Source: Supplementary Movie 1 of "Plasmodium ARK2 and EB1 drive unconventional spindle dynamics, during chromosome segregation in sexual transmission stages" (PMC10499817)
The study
The authors tag ARK2 and other proteins in this rodent malaria parasite, film them live in the sexual stages that normally develop in the mosquito, and test what happens when they are depleted or deleted. After activation, a male gametocyte replicates its genome from 1N to 8N in three rapid rounds within about 8 min, without dividing its nucleus between rounds.

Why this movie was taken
It is part of the basic description of where ARK2 is during male gametocyte development. Live gametocytes carry ARK2 fused to GFP at its own gene locus (green); they are purified from mouse blood and activated in ookinete medium. DNA is stained with Hoechst (blue). One panel, widefield fluorescence, 63x objective, filmed within the period 1 to 2 min after activation. Stills from it in the paper are 5 s apart; the interval between movie frames is not stated separately. There is no clock or scale bar in the frames.

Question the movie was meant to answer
Where is ARK2-GFP in the cell early after activation, and does its distribution change over time?

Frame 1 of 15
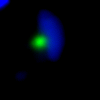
The male gametocyte has just been triggered to become gametes, and at this point its ARK2 is gathered in one compact focus against the concave flank of a single, undivided, crescent-shaped DNA mass. In the mosquito gut, a temperature drop and xanthurenic acid set off this programme, and ookinete medium mimics those cues. From other work, the cell then runs three rounds of replication and spindle formation inside an intact nuclear envelope. A two-part organising centre spans that envelope: its nuclear side nucleates spindle microtubules, while its cytoplasmic side carries the basal bodies that build axonemes for eight flagellated gametes. The first spindle is visible 1 to 2 min after activation (PMC8789139). Aurora kinases elsewhere control spindle assembly and chromosome attachment, so the movie asks where ARK2 sits as that happens, and whether it moves.

ARK2-GFP, expressed from its own locus, is barely detectable over the rest of the DNA, so the kinase is concentrated rather than spread through the nucleus. The site suggests a spindle or spindle pole, probably before visible pole separation, but no tubulin, kinetochore or envelope marker confirms this, and widefield blur could merge two close foci. The bright Hoechst-stained body at the edge of the field probably belongs to a neighbouring cell. The small dim one could be a neighbour or an out-of-focus part of this cell's own DNA.

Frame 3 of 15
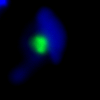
The ARK2-bearing structure is starting to extend along the DNA: the near-round focus has become a short bar lying roughly parallel to the concave flank of the crescent. It lengthens progressively, by about a quarter to a third, and mainly along that one axis, which brighter display or defocus alone would not readily explain. Probably the first spindle is elongating as duplicated poles begin to move apart, with ARK2 carried on its microtubules or poles. A rod already present and rotating into view could look similar, and no pole marker separates these readings.

The main Hoechst-stained DNA remains a single mass, so ARK2 is rearranging without visible nuclear division, as expected when successive mitoses share one nucleus. Its small change in outline is more likely tilt or focus than segregation.

Faint Hoechst haze now links the small dim body to the main DNA beside the focus. In the intervening frame a weak, diffuse ARK2-GFP haze also covers the main DNA and this dim body, but is much weaker over the Hoechst-brighter body at the edge of the field, so it is not Hoechst spilling over. The dim body is therefore probably part of this same gametocyte, perhaps DNA of the same nucleus lying out of focus, and a small pool of ARK2 is probably unbound.

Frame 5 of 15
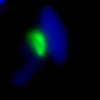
The ARK2-bearing structure keeps extending, consistent with the first spindle pushing its poles apart. Its long axis has grown by about two-fifths, from a short bar to a wedge along the DNA's inner flank. Both ends extend, but the broad end advances further and leans slightly away from the DNA, while the other narrows to a blunt tip.

ARK2 still fills the space between the ends without a clear gap. This suggests that it lies along the spindle or that blur merges signals from the two poles. The softer, wider end may be a pole tilting out of focus, so the asymmetry need not mean that one pole holds more ARK2. Continued growth strengthens the elongation reading, though rotation could still contribute.

Hoechst-stained DNA remains one mass and looks straighter, with no split matching the ARK2 extension. Spindle growth, if that is what this is, therefore precedes any visible chromatin separation.

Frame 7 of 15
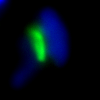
The presumptive first spindle keeps lengthening and is now slimmer, as expected if its two poles are being driven apart while the microtubules between them slide or grow. The ARK2 structure has gone from a wedge to a gently curved rod, roughly a third longer, and both ends have advanced relative to the DNA. Its broad end has narrowed, though it remains more diffuse than the other end.

ARK2 still runs without a gap from end to end, with slightly brighter stretches toward each half rather than two separate spots. As the ends move apart, two blurred pole foci become a less likely explanation for the filled middle, so ARK2 probably lies along the spindle itself. A rod tilting into the focal plane would also look longer and thinner, so rotation remains possible.

Hoechst-stained DNA stays undivided beside the rod, with no sign of chromatin following either end.

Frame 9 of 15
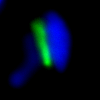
The presumptive first spindle keeps elongating and has straightened, as expected if its poles are still being pushed apart along a stiff microtubule bundle. The ARK2 rod is about a quarter longer, has lost most of its bend and now runs beside roughly four-fifths of the DNA's length. Relative to the DNA, most of the gain is at the diffuse end.

ARK2 remains continuous, but the two brighter stretches have given way to a gradient: strongest near the sharp end, weaker along the other half. Spreading the same kinase over a longer spindle would dim both halves alike, so it does not account for the gradient. The gradient could mean more ARK2 near one pole, but the dim end is also the blurrier one, so tilt out of focus is at least as likely.

The main DNA stays in one piece. Its Hoechst brightens because the bright neighbour has nearly left the field and the display appears rescaled to what remains, so this is no evidence of replication. The faint DNA now resolves as a curved band flanking the rod's other side and still joined to the main mass by haze, so the spindle may be lying in a groove between two parts of one nucleus.

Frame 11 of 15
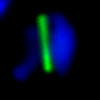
The presumptive first spindle is still lengthening, now as a straight, even rod about one-fifth longer that spans essentially the full length of the main DNA mass. The gain accrues steadily and both ends advance, as expected if motors or growing microtubules keep pushing the poles apart.

The formerly diffuse end has sharpened, narrowed and brightened, so much of the earlier ARK2 gradient was probably focus rather than one pole holding more kinase. That also means the rod may have tilted toward the focal plane, which could account for part of the latest gain. ARK2 remains continuous, with the strongest signal near one end, a moderately bright opposite end and a weaker middle. This could be early enrichment toward the poles, though no pole marker confirms it.

The DNA remains one mass. Its Hoechst signal has softened, especially at the tips, as the rod sharpened, which fits the two lying at different depths better than chromatin moving.

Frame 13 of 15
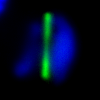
ARK2 is now parting toward the two ends of the presumptive first spindle as it elongates. The rod has grown by about one-seventh, with both ends advancing, while its middle has steadily dimmed from about two-thirds to two-fifths of the peak, forming a faint and slightly narrowed waist. Bleaching or a change in display would dim the whole rod, and blur would broaden the waist, so neither explains this well. More likely, the two half-spindles are separating, leaving fewer microtubules or less ARK2 between them. Because elongation continues without a pause as the middle empties, lengthening and clearing look like one continuous process. The kinase still bridges the waist and fills a broad stretch at each end rather than a point, suggesting it is on polar spindle microtubules as well as, or instead of, the poles themselves. One end remains brighter.

The rod, the main DNA mass and the faint Hoechst band turn slightly in the same direction, and haze still joins the band to the main DNA. This supports the band belonging to the same cell, probably the same nucleus, with the spindle lying in the DNA-poor corridor between them. The main DNA still shows no split matching the ARK2 waist.

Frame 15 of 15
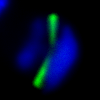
The first spindle, as I read it, is resolving into two half-spindles: ARK2 has almost left the middle and now lies in two tapered arms, each strongest and broadest toward its outer end. The ends have moved apart by about another seventh at a steady pace. The middle is now only about an eighth as bright as the peaks, close to the diffuse nuclear haze, so separation is nearly complete.

The arms stay nearly aligned and turn together with the DNA until the last step, when the structure kinks at the waist by a little over 20 degrees. One arm follows the turning DNA while the other swings back to about its earlier direction. A rigid rod changing tilt would not do this. The midzone may have become flexible, or the spindle may be bending around the nuclear surface. The arms are now similarly bright, so the earlier imbalance was probably mostly focus.

In other work the kinetochore marker NDC80 also stretches into a bridge and splits (PMC7340582). In the study's companion movie of both proteins, however, ARK2 clears the middle and concentrates at the ends while NDC80 still fills the bridge. ARK2 here is therefore probably following polar spindle microtubules rather than kinetochores, though neither is labelled.

The main Hoechst-stained DNA remains undivided. A faint patch stays beneath the arm that swung back as the main mass turns away from it. It is not GFP spillover, because the equally bright other tip has none, but it is too weak to call segregation.

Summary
An activated male gametocyte builds its mitotic spindles inside one undivided nucleus, so poles must separate without the nucleus splitting. ARK2 starts as one compact focus against the DNA (frame 1). It extends into a short bar and wedge (frames 3 to 5), then a slim rod (frames 7 to 11) running the length of the main DNA mass. The middle dims into a waist by frame 13, and by frame 15 ARK2 occupies two tapered arms with only a trace between them. The structure becomes roughly five times longer overall, and from frame 9 its ends separate by a similar amount in every frame, with no pause before the middle empties. I read this as first-spindle elongation and separation into half-spindles, although no spindle or pole marker is present. The main Hoechst-stained mass changes outline but does not visibly divide.

All this falls within 1 to 2 min after activation. The movie has no clock, and the 5 s spacing is given only for the published stills, so I cannot give rates. Some early lengthening may be rotation, but the later waist and kink are not explained that way. Each frame appears scaled to its own brightest point, so only brightness along the rod within a frame is informative, not total ARK2.

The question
The movie answers the distribution question clearly for this cell: ARK2 is concentrated beside the DNA and redistributes from a focus (frame 1) to a wedge (frame 5), a continuous rod (frames 9 and 11) and two opposed arms (frames 13 and 15). It answers the location question only partly. The shape sequence strongly suggests spindle association, but without tubulin, kinetochore, pole or envelope markers it cannot separate spindle microtubules from kinetochores or poles, or show directly that ARK2 is intranuclear. Complete separation is not clearly seen, since the trace in the middle of frame 15 is close to nuclear haze, and the arms have not contracted to foci. One cell cannot show how typical the sequence is, and localisation does not show what ARK2 does.

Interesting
ARK2 fills each arm, strongest outward, rather than marking a point. In the study's companion movie with tagged NDC80, ARK2 reaches beyond the kinetochores at the ends and clears the middle while NDC80 still spans it. EB1, which decorates the full length of spindle microtubules (PMC10199041), also parts into two arms in a companion movie. In later work ARK1 lies outside ARK2 at the poles (PMC12946202). ARK2 is thus more likely on polar spindle microtubules than on kinetochores or only at the poles. Confidence is moderate to high; expansion microscopy with tubulin and a pole marker would test it.

The structure kinks at its waist in the last frame, once ARK2 has nearly left the middle. Loss of overlapping microtubules could create a flexible hinge, but in the companion movie the bridge begins to arch while its middle still carries ARK2, so bending around the nucleus is at least as likely. The kink is clear, the cause a guess; live tubulin imaging or laser cutting of the bridge could test it.

ARK2 lies between the main DNA and a fainter Hoechst band. The band is joined to the main mass by haze, shares its weak ARK2-GFP haze early on and turns with it, so it probably belongs to this cell. The nucleus may wrap around the spindle, leaving a DNA-poor corridor, so segregation would occur along its border rather than by splitting the mass. Confidence is moderate for the same cell, low for the wrapping. Volumetric imaging with an envelope marker and tagged centromeres would decide.

